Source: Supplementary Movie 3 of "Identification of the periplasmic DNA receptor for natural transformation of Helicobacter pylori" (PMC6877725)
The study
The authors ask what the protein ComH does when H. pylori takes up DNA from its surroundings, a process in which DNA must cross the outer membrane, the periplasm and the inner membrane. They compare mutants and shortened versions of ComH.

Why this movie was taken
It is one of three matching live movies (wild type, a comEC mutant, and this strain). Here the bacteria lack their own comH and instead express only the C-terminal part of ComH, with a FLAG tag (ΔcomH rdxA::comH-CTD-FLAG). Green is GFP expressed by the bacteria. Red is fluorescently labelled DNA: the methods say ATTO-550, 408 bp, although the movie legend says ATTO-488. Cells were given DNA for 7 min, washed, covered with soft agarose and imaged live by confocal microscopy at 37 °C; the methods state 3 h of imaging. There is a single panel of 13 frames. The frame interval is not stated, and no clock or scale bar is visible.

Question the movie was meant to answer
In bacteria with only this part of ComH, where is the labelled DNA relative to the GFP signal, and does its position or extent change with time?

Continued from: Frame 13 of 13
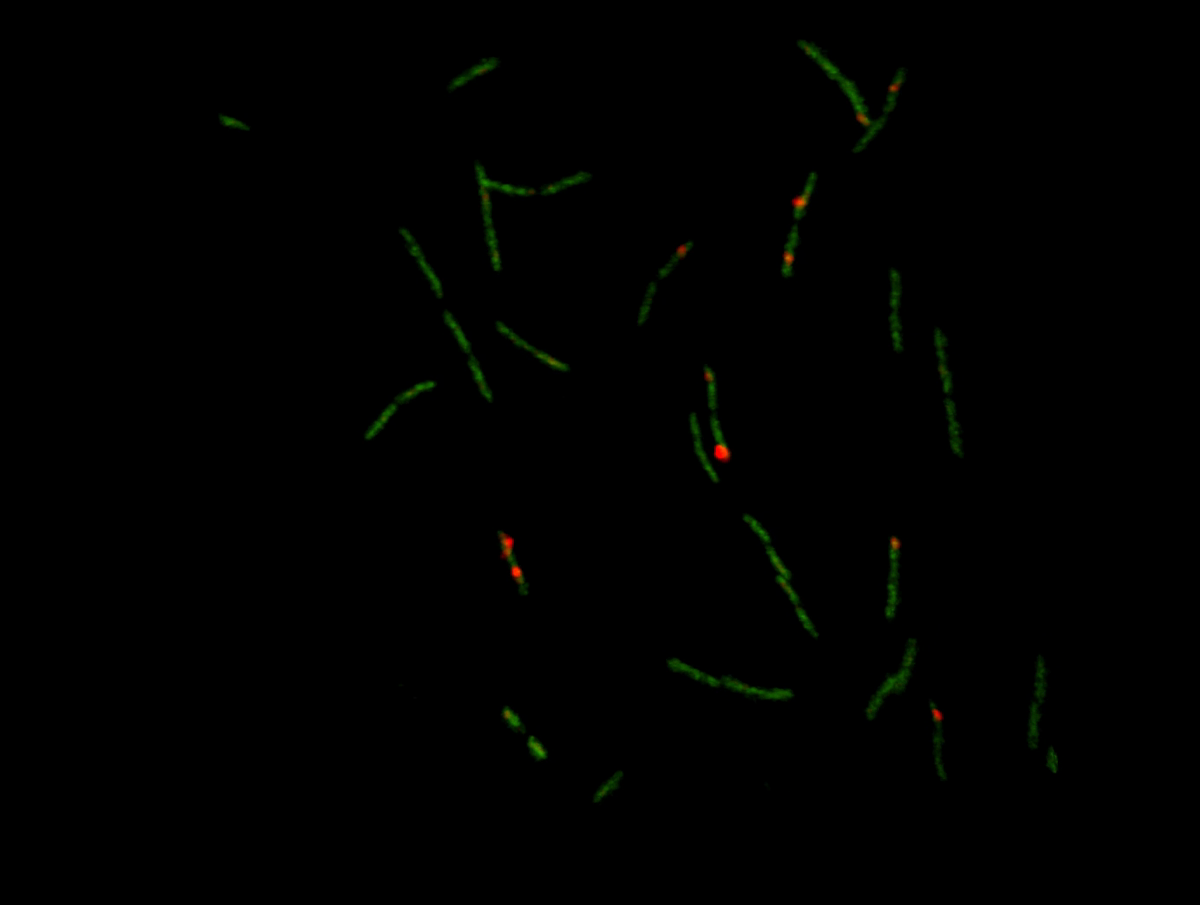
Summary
In natural transformation, *H. pylori* brings DNA into the periplasm with its ComB machinery, and ComEC passes it through the inner membrane (PMC4864210). These cells have only the C-terminal part of ComH, and labelled DNA sits on or in some of them as compact foci. At frame 1 most foci are polar, at or beyond the GFP edge, while many cells carry little or none. Labelled DNA falls by about a quarter by frame 3. One rod loses its focus by frame 2, and others gain one abruptly (frames 2, 4 and 6), which fits detachment, late binding or focus change better than import. From frame 9 a rod constricts between two foci. In frames 11–13 the multi-focus cell's larger deposit is reshaped into touching lobes, and the largest polar focus persists to the end. Most rods lengthen 1.4- to 2-fold and many constrict, so most are alive. If 13 frames span the stated 3 h, each step is about 15 min; the movie itself has no clock.

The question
Partly answered. The DNA stays in discrete foci from frame 1 to 13, and no cell shows it extending steadily along the cytoplasm; DNA signal along cell bodies falls early, then stays flat. Early foci lie mainly at or beyond the GFP edge. From frames 7–8 several have GFP beyond them, mainly because the cells grow past them, so position relative to the pole changes while extent does not clearly grow. This fits DNA held in the periplasm, with the C-terminal fragment supporting uptake or retention but not visible entry. A review gives the same division of labour, the C-terminus sufficing for periplasmic uptake and the N-terminus docking to ComEC (PMC7366825), although it draws on this group's study. In the matching *comEC* movie the few foci also stay compact and nearly vanish, so fading is no evidence of entry. In the wild-type movie, body DNA signal recovers slightly after its early fall, as it does not here, but GFP rises too, so this is weak evidence. Confocal overlap in such thin cells cannot separate periplasm, outer surface and cytoplasm. DNase treatment is needed.

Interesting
1. Cells outgrow their foci. In the dividing rod, the two foci keep the same spacing from frame 8 to 13 while the cell lengthens by about a quarter, and new length appears beyond them; one rod near the top does the same, and so does a *comEC* cell. This weakens my earlier reading of foci riding on inert poles: DNA may slide, or be stuck to the substrate while the cell grows past it. Fairly sure of the movement, unsure of the cause. Test with DNase, fixed beads and a cell-wall growth label.

2. Cells start new constrictions before separating. The long central pair shows paler zones or gaps within its halves from frame 10, and the halves slip side by side only at frame 12, suggesting that daughter separation lags behind cytoplasmic division. Fairly sure. Test with membrane dye and labelled FtsZ.

3. Growth is uneven. The multi-focus cell lengthens by less than a fifth and the slender rod that gained a focus at frame 2 hardly at all, although the cell with the largest focus grows about 1.4-fold, so DNA load alone is a poor explanation. The rod below the multi-focus cell splits into two GFP bodies that shorten and brighten from frame 9 to 13, possibly from stress or early coccoid conversion. Low confidence. Test with viability dye, longer imaging and more cells.

